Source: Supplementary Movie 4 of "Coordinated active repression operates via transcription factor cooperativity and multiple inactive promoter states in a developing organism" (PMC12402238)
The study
The authors film transcription live in early Drosophila embryos and use mathematical modelling to ask how the repressor protein Snail (Sna) affects the bursting of its target genes, including snail itself.

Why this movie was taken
It shows the wild-type version in a set of reporter transgenes (label: snaDistal>24xMS2-y). Transcription of a yellow reporter carrying 24 MS2 stem loops is driven by the intact snail distal enhancer, which has a cluster of nine Sna binding sites; the companion movies show versions with sites mutated or absent. Red: His2Av-mRFP, marking nuclei (chromatin). Green: MCP-eGFP, which binds the MS2 loops in nascent RNA, so bright nuclear spots are sites of active transcription. Single panel, ventral region of the embryo, centred near the presumptive ventral midline. Nuclear cycle 14, beginning at mitosis. Methods: Airyscan stacks of 30 planes, 0.5 µm apart, every 3.86 s. The printed clock runs from 00:00 to 55:27, apparently min:s. No scale bar.

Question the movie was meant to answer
When, where and how strongly is this reporter transcribed in individual nuclei during nuclear cycle 14?

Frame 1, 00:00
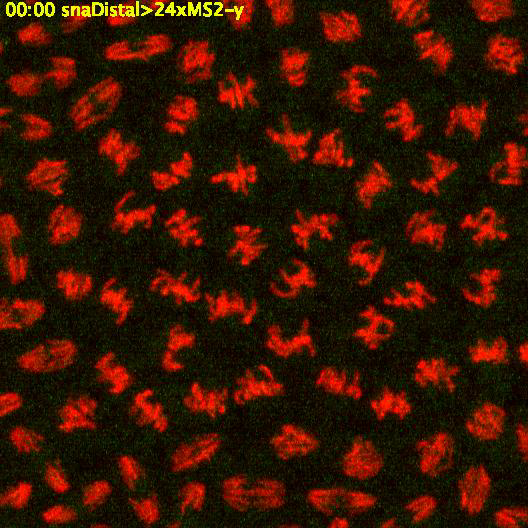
This is the syncytial blastoderm of a fly embryo, where thousands of nuclei share one cytoplasm beneath the surface and divide almost in step. On the ventral side, high nuclear Dorsal, together with Twist, is known to switch on snail in the presumptive mesoderm. Snail protein represses other genes and also binds its own distal enhancer. Here that enhancer, with all nine Snail sites intact, drives a yellow reporter, and MCP-eGFP gathers on the MS2 loops of its nascent RNA. A spot's brightness therefore tracks how many polymerases are carrying loop-containing transcripts, and its flicker over minutes should reveal bursting. The experiment asks how accumulating Snail shapes that output when its sites are present.

At this moment the nuclei are in the mitosis that ends cycle 13. His2Av marks compact chromosomes with projecting arms in the central nuclei, around prometaphase to metaphase, while many toward the edges of the field have already pulled their chromatids into paired, parallel masses in anaphase. This staggering fits the mitotic waves known to sweep the syncytium. MCP-eGFP is only diffuse, with no clear transcription spots, as expected when chromosomes condense and polymerases are cleared from them. The reporter thus starts cycle 14 essentially silent, and each daughter nucleus will have to restart it.

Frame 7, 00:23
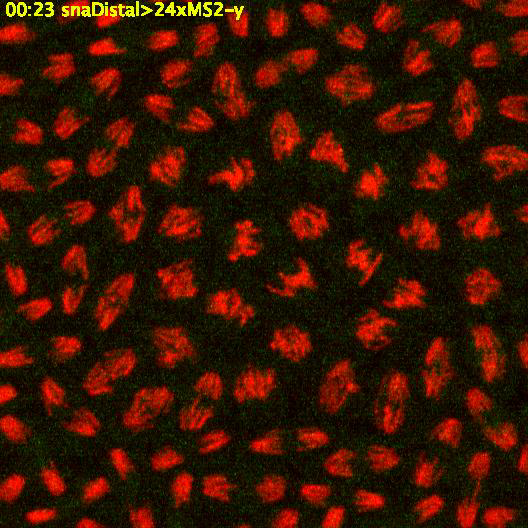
Anaphase is spreading inward from the edges of the field, as nucleus after nucleus releases its sister chromatids. Many outer nuclei have already become two separate daughter chromatin masses. A ring further in holds chromatids that are just parting, and a small central group still has compact, unseparated chromosomes. A single nucleus goes from loosening its chromosome mass to two clearly spaced sets in roughly 15 s. The chromatid arms trail toward the spindle midzone, as expected when kinetochores lead the pull toward the poles.

The local trigger is probably the anaphase-promoting complex, known to free separase to cut cohesin and to destroy cyclin B. In these embryos, Cdk1 activity waves are known to coordinate mitosis across the shared cytoplasm, so the inward order probably reflects small timing differences set by those waves.

MCP-eGFP remains diffuse, with no convincing spots even in the most advanced daughters. Their chromatin is still compact, so the reporter has not visibly restarted.

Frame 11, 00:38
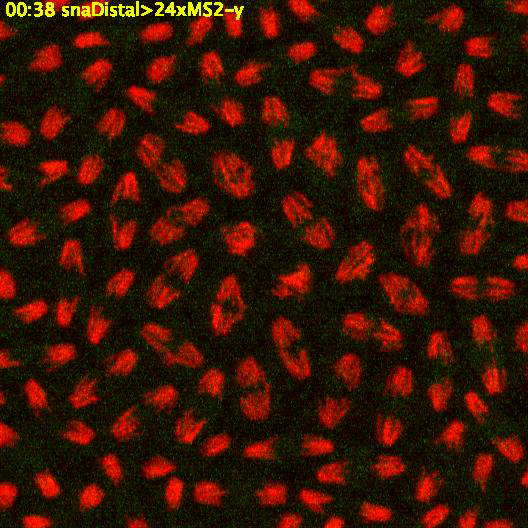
The anaphase wave has now nearly closed on the central nuclei. Most nuclei that held compact chromosomes 15 s ago have split or are splitting, and only about two or three near the centre still look unseparated or barely loosened. Within one nucleus, His2Av chromatin first stretches along the spindle axis and opens in the middle, with the last arms still bridging the gap, before two distinct sets appear. This fits poleward pull on the kinetochores, with the longest arms clearing the midzone last. One pair left of centre still trails long arms between well-parted sisters, while the earliest daughters toward the edges have mostly drawn theirs in and become compact ovals, probably in late anaphase.

The steady inward advance supports a shared, cytoplasm-borne timing signal over independent triggering of each nucleus. It also gives outer daughters a head start of tens of seconds into cycle 14. MCP-eGFP still forms no clear spots, so the reporter shows no detectable transcription.

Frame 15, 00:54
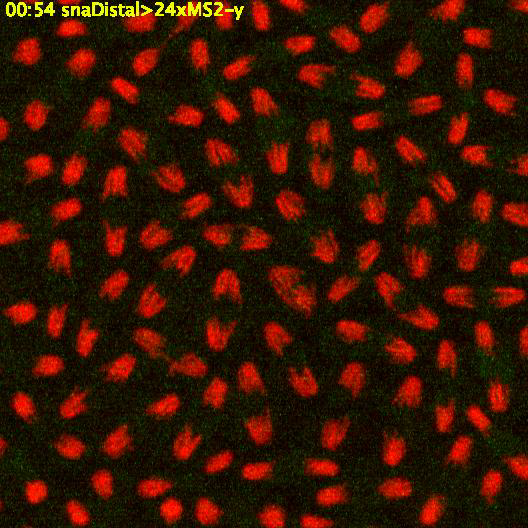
The anaphase wave has now reached the last central nucleus. Its His2Av mass was compact at 00:38, loosened, and is now opening along the spindle axis with arms still spanning the gap. Its neighbour just up and to the left went from compact to two separate sets in the same 16 s, so even the latest nuclei divide at the usual speed; they start late rather than run slowly. Around them, daughters are shortening their trailing arms, and those toward the edges have become smooth, dense ovals, consistent with late anaphase.

Two sister pairs separate less cleanly. One near the upper edge of the field is joined by a thin, taut chromatin strand that draws one sister to a point, and one below and left of centre keeps a fine link. These may be long arms, or sister DNA not yet fully untangled. In other embryos, persistent bridges can cause daughter nuclei to drop out of the surface layer, so their fate is worth following.

MCP-eGFP still forms no transcription spots.

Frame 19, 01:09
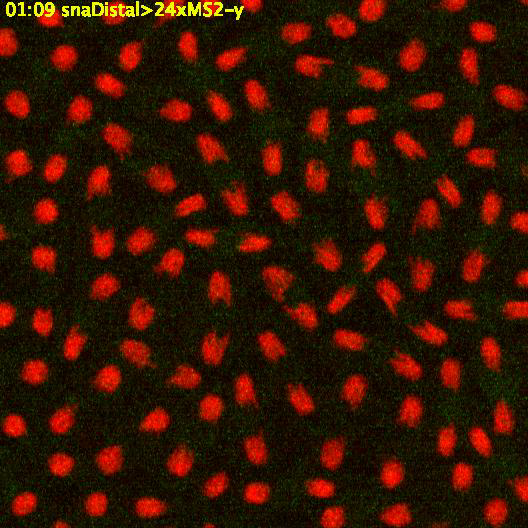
The last central nucleus has completed the split, so every nucleus in view has now separated its sister chromatids. Its two His2Av masses were joined by a thin neck at 01:01 and are now distinct, though their trailing arms still nearly touch. Toward the edges, especially lower left, daughters have drawn in their arms and rounded up, consistent with telophase.

The daughters are also spreading away from the late-dividing centre: those to the left, above and below it shift in different directions, which argues against simple drift of the embryo. Elongating central spindles probably push neighbours through the shared cytoplasm toward regions where anaphase is already over; similar nuclear flows are known to follow mitotic waves in other fly embryos.

The pair linked below and left of centre had parted by 01:01, leaving shrinking tails, so slow arms or a brief tangle fit better than a lasting bridge. The upper strand has faded, but its release is uncertain.

MCP-eGFP still forms no transcription spots.

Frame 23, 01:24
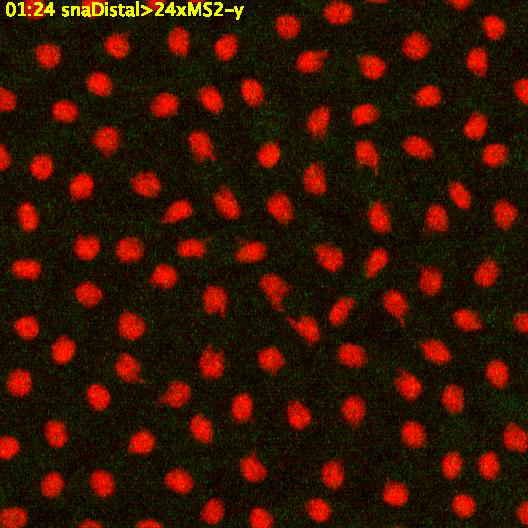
The daughters are now moving from late anaphase toward telophase, again with the outer ones ahead. Their His2Av masses have drawn in the chromosome arms and become rounder and denser, while many central daughters still carry short tails. The last pair to divide keeps thin tails pointing at each other with the tips almost touching, so complete separation of its longest arms is not certain. The upper pair is now clearly apart, one sister nearly round and the other with a short tail, which makes a lasting bridge unlikely.

Spreading continues and now also shows to the right, so nuclei move away from the late-dividing centre on every side. Those below travel farthest, perhaps because a slight downward shift of the whole layer adds to the outflow. Spindle elongation, cytoplasmic flow, or both could drive it.

MCP-eGFP remains diffuse, neither enriched in the chromatin nor forming spots. The compact chromatin probably still has to decondense before the reporter can restart.

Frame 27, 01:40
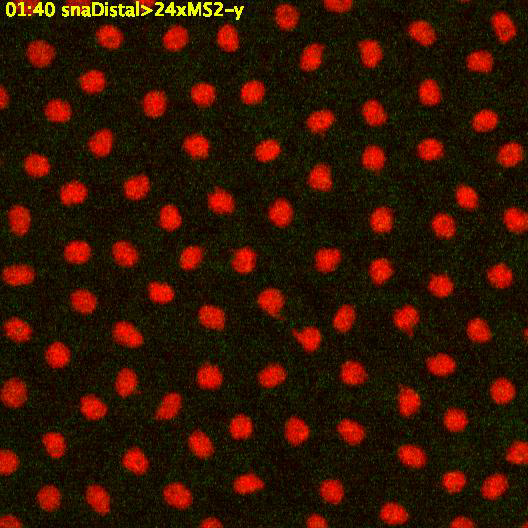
The daughter nuclei are moving into telophase, and the central ones are now catching up. Most have drawn in their His2Av-marked arms and become smooth, rounded masses, while only a few near and below the centre keep short tails. In the last pair to divide, the facing tails have shortened and a clear gap has opened between them, so the doubt about their separation is largely settled. The bodies of these sisters have barely moved further apart, which suggests that this stage is mainly arm recoil and compaction, with little further poleward travel.

The layer still spreads in all directions, with a downward bias, so spindle-driven flow plus a slight overall shift remains the simplest reading. A few nuclei near the left edge look slightly larger and paler, possibly the first decondensation, although a change in focal depth could do the same.

MCP-eGFP still forms no spots. The reporter is probably waiting for nuclei to re-form and polymerase to reload.

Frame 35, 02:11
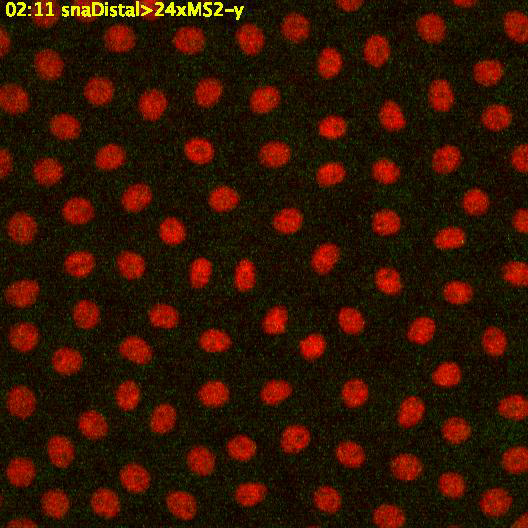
The daughters are beginning to decondense their chromatin, which will turn compact telophase masses back into working nuclei. His2Av signal thins and spreads over a larger area in each nucleus, first at the left and other outer regions and then inward, while the last-dividing central pair stays among the densest. This graded order supports real decondensation, as suspected at the left edge at 01:40, because bleaching would not follow division order. Nuclear envelopes are probably re-forming and importing proteins that swell the nuclei, though neither is labelled here.

In the last pair, the remaining tails are drawn into the chromatin over about 30 s and both sisters end up rounded, so they separated without a lasting bridge.

The spread has also changed: left-hand nuclei now move back inward, while right-hand ones still move outward. This may be a recoil of the layer after mitosis, as known in other fly embryos, combined with an overall shift.

MCP-eGFP forms no convincing spots, so transcription has not visibly restarted.

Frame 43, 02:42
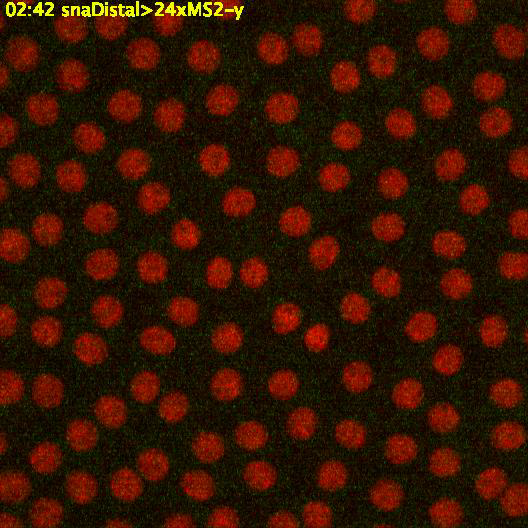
The daughters are rebuilding interphase nuclei while the layer recoils toward the site of the last divisions. Across the field, flattened His2Av ovals become rounder, larger and paler, consistent with decondensing chromatin inside re-formed envelopes that are swelling by import (neither labelled). Of the last central pair, the lower-right sister stays the smallest and densest, so the order of division still sets the order of recovery.

The inward flow now comes from all sides. Nuclei above move down, those below move up, and left-hand nuclei travel farthest. Right-hand nuclei have stalled or turned slightly inward, which strengthens recoil over simple drift, although a rightward bias remains. Some late-dividing sisters also move closer together, as expected if their spindles have stopped pushing. Elastic return of the cortex and cytoplasm, or active cytoskeletal flow, could drive the movement.

MCP-eGFP shows no persistent nuclear spots, so chromatin opening precedes any detectable reporter output. Polymerase reloading, or the accumulation of enough loop-containing RNA, probably still limits it.

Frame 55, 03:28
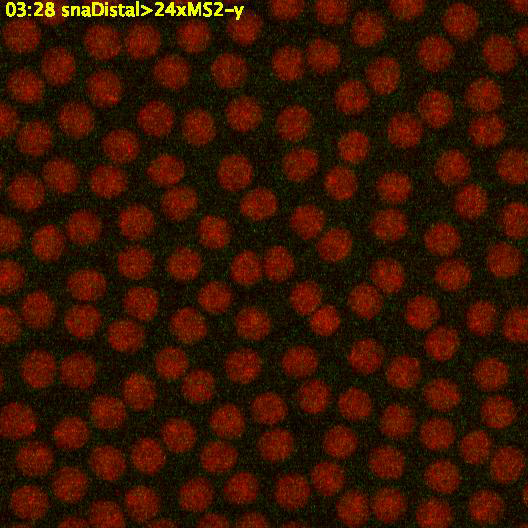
The layer is now recoiling from every side, including the right: nuclei near the right edge, stalled or barely turning at 02:42, now clearly move inward. Left-hand nuclei still travel farthest, and those from above and below converge too, so more nuclei crowd into the field. Drift alone cannot produce this convergence. The flow meets to the right of and above the last-dividing pair, which is itself carried that way, so either an overall shift adds to the recoil or its centre does not coincide with the last division.

Nuclei keep rebuilding: His2Av masses grow larger, rounder and paler, as expected if histone-bearing chromatin spreads through swelling nuclei. The late lower-right sister loses its dense appearance within about 45 s and nearly catches up, though it remains small. Its start was delayed, but its recovery is not obviously slow.

MCP-eGFP still forms no spot that persists in one nucleus. Decondensed-looking chromatin is therefore not yet accompanied by detectable reporter RNA synthesis; initiation, or elongation through enough loops, probably lags.

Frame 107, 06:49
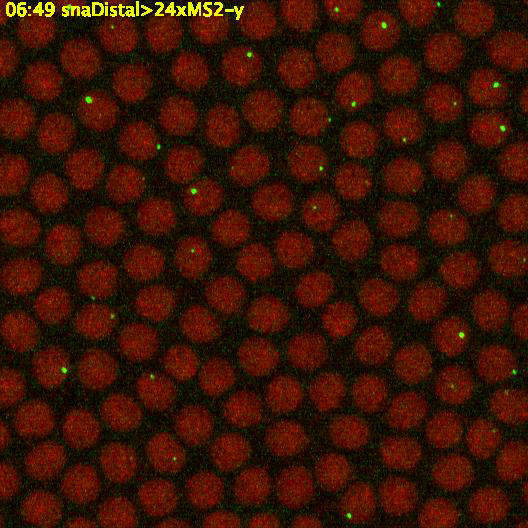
The reporter has restarted: individual nuclei are switching on the snail distal enhancer's target promoter, one after another. The first persistent MCP-eGFP spot is barely detectable at about 04:07, in a nucleus in the upper left, and brightens over roughly two minutes, as expected when successive polymerases load and carry growing loop-containing RNA. Later nuclei can ramp up faster: one below and to the right has no clear spot at 05:39 but is bright by 06:49. Active nuclei rise from a few at 05:08 to roughly 30, each with one spot, which fits a single reporter copy.

Most nuclei remain silent, often beside bright ones, yet the scatter is not even. Above the last divisions about two in five nuclei have started, against roughly one in seven around and below them, so local activator level probably biases onset. The late-dividing cluster is largely inactive, but so are its neighbours below, which divided earlier, so its late start explains little. Within each region onset still varies by over two minutes, more than the division lag, which points to a probabilistic promoter step. Dorsal and Twist probably drive initiation; Snail's influence cannot yet be read. Nuclei keep swelling, giving the reactivating genome more room.

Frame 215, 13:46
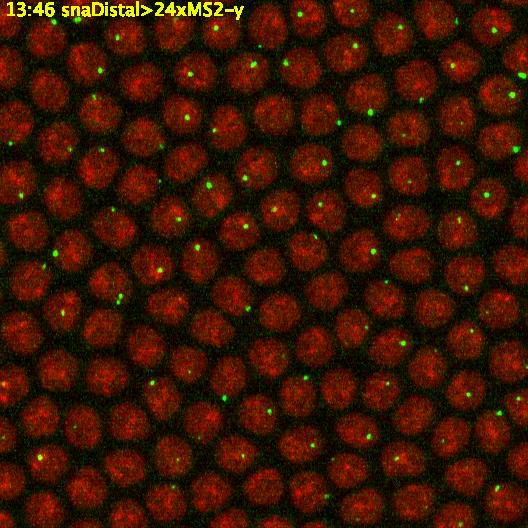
Activation is spreading through the mesoderm, and some promoters are already pausing. Active nuclei rise from roughly 30 to a clear majority, with most of the gain by about 11:30. Onset thus varies by many minutes, far more than the division lag, which supports a probabilistic promoter step. About a quarter of the nuclei around the last divisions have not yet started, but so have a similar share of those farthest from them, so late division accounts for little of the remaining silence.

Individual nuclei now show bursting. One left of centre brightens from a faint MCP-eGFP spot at 06:49, stays bright through 11:27, then is dark at 12:36 and 13:46. Its promoter probably stopped initiating and the loaded polymerases ran off. A neighbour to its right lights up by 11:27 and is dark by 13:46. Snail could favour such pauses as it accumulates, but ordinary bursting gives the same pattern.

One nucleus shows two adjoining spots, probably replicated sister chromatids. His2Av has become patchy, with bright foci, consistent with the heterochromatin known to consolidate in cycle 14.

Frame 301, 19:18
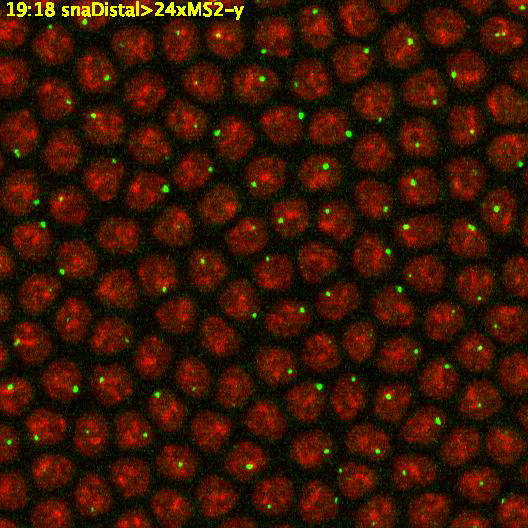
The mesoderm now has most of its promoters engaged, and output changes mainly because individual promoters cycle between strong and weak transcription. Several nuclei around the last divisions and toward the lower left that lacked MCP-eGFP spots now have them, so the central lag was a delay rather than lasting silence.

At lower right, two adjacent nuclei start from dark, show faint spots by 14:40, brighten within about a minute and stay active to 19:18, with some flicker. Another neighbour goes dark by 16:28 and remains so. Others switch back on: one nucleus dims by 14:40, regains a bright, partly double spot (probably sister chromatids) at 17:29, then is dark at 19:18. Nearby nuclei thus differ despite presumably similar Dorsal, Twist and Snail levels, which favours local, probabilistic initiation.

Snail is probably accumulating, but there is no field-wide shutdown. It may tune burst strength or timing, though this movie alone cannot separate that from ordinary bursting. His2Av foci become more distinct, consistent with continued heterochromatin consolidation.

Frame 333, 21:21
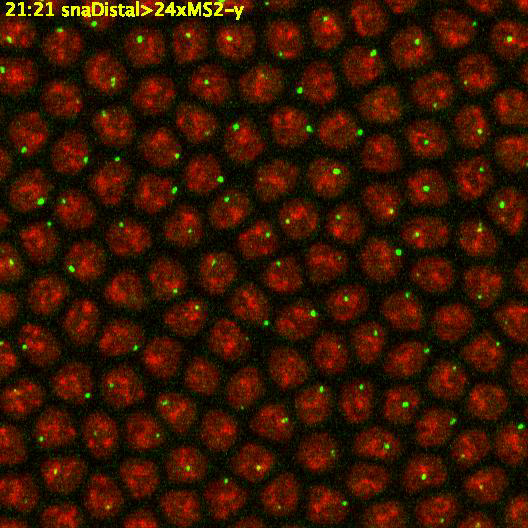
Reporter output stays roughly steady across the mesoderm because promoters switching on replace those winding down. Toward the lower left, a nucleus with no MCP-eGFP spot at 19:18 gains a faint one at 20:35 and is clearly active by 21:21. Its neighbour just below keeps a small spot through 20:35, then goes dark. Two others nearby, bright at 20:19, are much dimmer by 21:21, one fading gradually over about a minute.

Gradual fading fits reduced initiation while polymerases already on the gene finish and release their RNA. Another nearby nucleus dims, briefly resolves into two adjoining spots, probably sister chromatids, then brightens again. So some dips are not full shutdowns, and chromatid separation or uneven polymerase loading may add to the flicker.

Opposite changes in neighbours again favour promoter-local switching over a shared signal. If Snail is acting now, it is not silencing the field; it could still alter burst frequency, duration or strength, which needs comparison with the site mutants.

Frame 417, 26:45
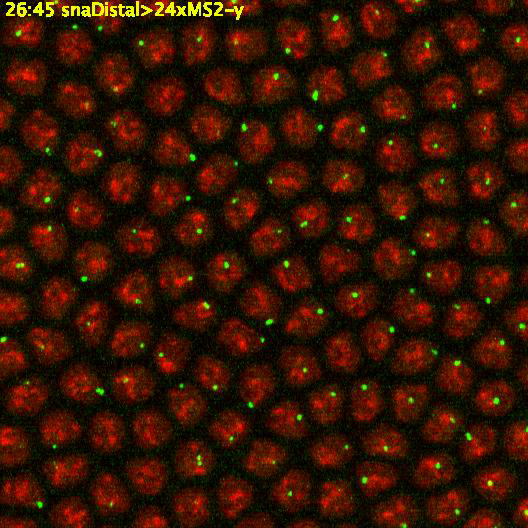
Reporter output reaches its highest level across the mesoderm, and promoters are still being recruited or re-engaged about 26 minutes into the cycle. The average MCP-eGFP spot is about a tenth brighter than at 21:21, while the share of nuclei with a spot changes little, so active promoters are carrying more nascent RNA. Just below the centre, a cluster of nuclei with no or barely detectable spots at 21:21 is now mostly active, so their earlier quiet was reversible. Others go the other way: one nucleus left of centre pulses up at about 24:57, fades by 25:51 and is dark at 26:45.

Its lower-right neighbour dims for about two minutes, then recovers without clearly going dark. Promoters therefore seem to move between strong and weak initiation as well as full silence, although a short off period can be masked while loaded polymerases finish. Another nearby nucleus repeatedly resolves into two adjoining spots, probably replicated sister chromatids, so one spot can sum two promoters.

Snail should be abundant by now, judging from other work, yet intact sites still permit peak transcription, so any repression here is partial. Its effect need not be negative: fixed-embryo work and modelling place snail's negative autoregulation on the proximal enhancer and suggest positive feedback through the distal one (PMC12135202).

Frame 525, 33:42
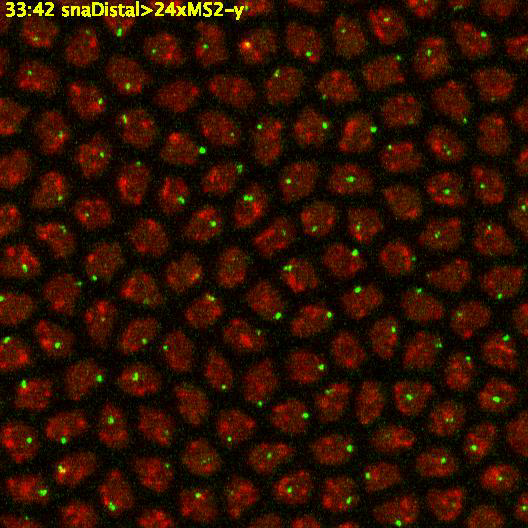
Individual promoters keep moving between weak, strong and silent transcription while about the same share of the mesoderm stays active. On the left side, one nucleus gains a faint MCP-eGFP spot by 27:55 and strengthens through 31:23–32:33; it looks dimmer by 33:42. A neighbour fades by 30:14 and shows no clear spot through 33:42. Another nucleus nearby is dark from about 30:14 to 32:33, then has a weak spot again. If that is the same promoter restarting, silence lasting minutes need not be permanent repression. However, the spot reappears at about 32:48, just when all nuclei abruptly look larger and paler, so a shift in imaged depth could have brought it back.

Two nuclei to their right instead dip around 29:04 without a clear shutdown, then brighten again, well before that shift. Initiation probably slows or pauses briefly while loaded polymerases keep RNA at the gene. Snail could lengthen pauses or weaken bursts, but these neighbours still do not change together.

Many nuclei now have more irregular outlines. Cellularization, known to proceed during cycle 14, probably reshapes them, although membranes are unlabelled.

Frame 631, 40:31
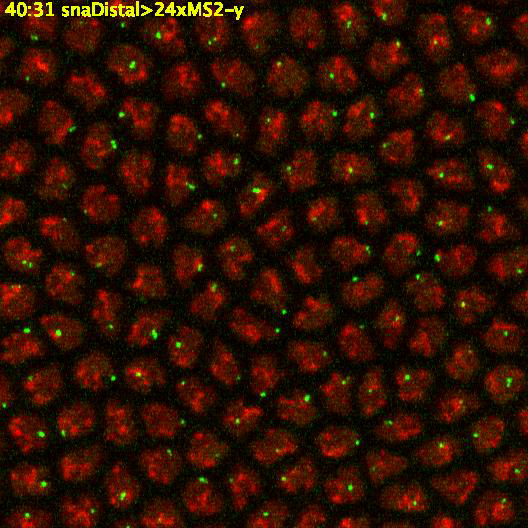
The mesoderm is still transcribing the reporter, but individual promoters are yielding less. The share of nuclei with an MCP-eGFP spot is about the same at 40:31 as at 33:42, while the average spot is dimmer by roughly an eighth, so the first change is in output per active promoter and not in how many are active. In the upper left, one of the brightest promoters holds through 37:03, then falls stepwise to a faint spot. Two others there fade by about 36–37 min and stay dark or barely detectable for several minutes.

Against this trend, a nucleus among them almost goes silent by 37:03, is bright again at 38:20, and then resolves into two strong adjoining spots, probably sister chromatids. Strong re-initiation is therefore still possible. Unbound MCP-eGFP in the nuclei falls only about 5% over the same time, so bleaching or deeper nuclei could contribute to the general dimming but probably do not explain all of it.

Accumulated Snail acting through its intact sites could be lowering burst strength, but declining activator input would look similar, and other work suggests Snail's feedback through this distal enhancer may even be positive (PMC12135202). His2Av also gathers into coarser clumps, consistent with continuing heterochromatin consolidation.

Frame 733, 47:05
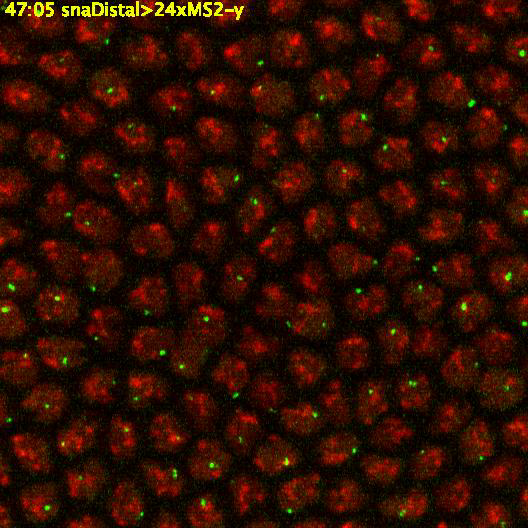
The mesoderm's output is weakening further, now mainly because fewer promoters are active: about two-thirds of nuclei have an MCP-eGFP spot at 40:31 but only about half at 47:05, while the remaining spots dim only slightly. Promoters that wind down increasingly stay weak or dark. In the upper left, one nucleus loses its bright spot between about 41:41 and 43:44 and remains faint to 47:05. Two neighbours go dark by about 43–45 min without recovering, and another flickers, rallies at 43:44, then goes dark. The paired sister-chromatid spots that were strong at 40:31 shrink to one modest spot.

Re-initiation still happens. It can be brief: a nearly silent nucleus lights up by 42:43, is strong at 43:44 and has mostly faded a minute later. It can also last: another in the same area lights up by about 42:20 and still has its spot at 47:05. Several toward the right are bright at 47:05, so there is no field-wide shutdown. Shorter or less frequent bursts would fit Snail acting through its intact sites, or falling activator input.

Nuclei are now unevenly spaced, and some overlap or differ in sharpness. They are probably shifting in depth as cellularization proceeds and gastrulation approaches, which could hide some spots and add to the loss.

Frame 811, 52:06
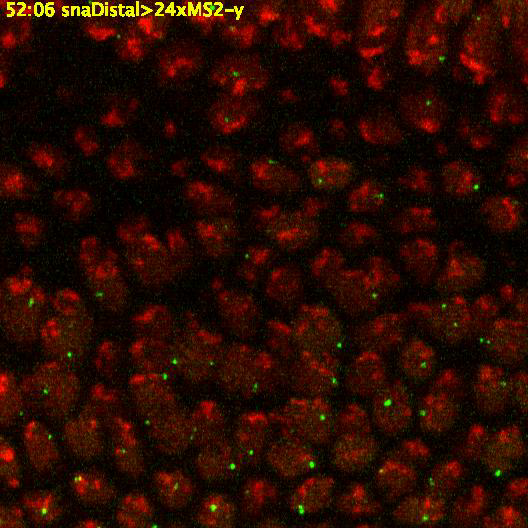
The mesoderm is probably starting gastrulation, and its nuclei are dropping out of the imaged volume. The layer is still nearly continuous at 48:45. From 49:39, nuclei in a band above the centre, most strongly to the left, shrink to small His2Av patches, and gaps widen through 52:06. Heterochromatin is known to sit apically in these nuclei, so the patches are probably apical caps of nuclei moving inward. Snail and Twist are known to promote apical constriction, with basal nuclear movement, as the ventral furrow forms; neither constriction nor membranes are visible here. Near the top edge, nuclei look elongated, consistent with cells stretching or tilting toward the furrow.

MCP-eGFP spots disappear from this band, but that cannot be read as repression. One promoter there switches on by 47:51, stays active through 50:26, then loses its spot as its nucleus shrinks from view. Toward the lower edge, where nuclei remain visible, several spots are still bright, so transcription continues. From here, spot counts mix bursting with tissue movement.

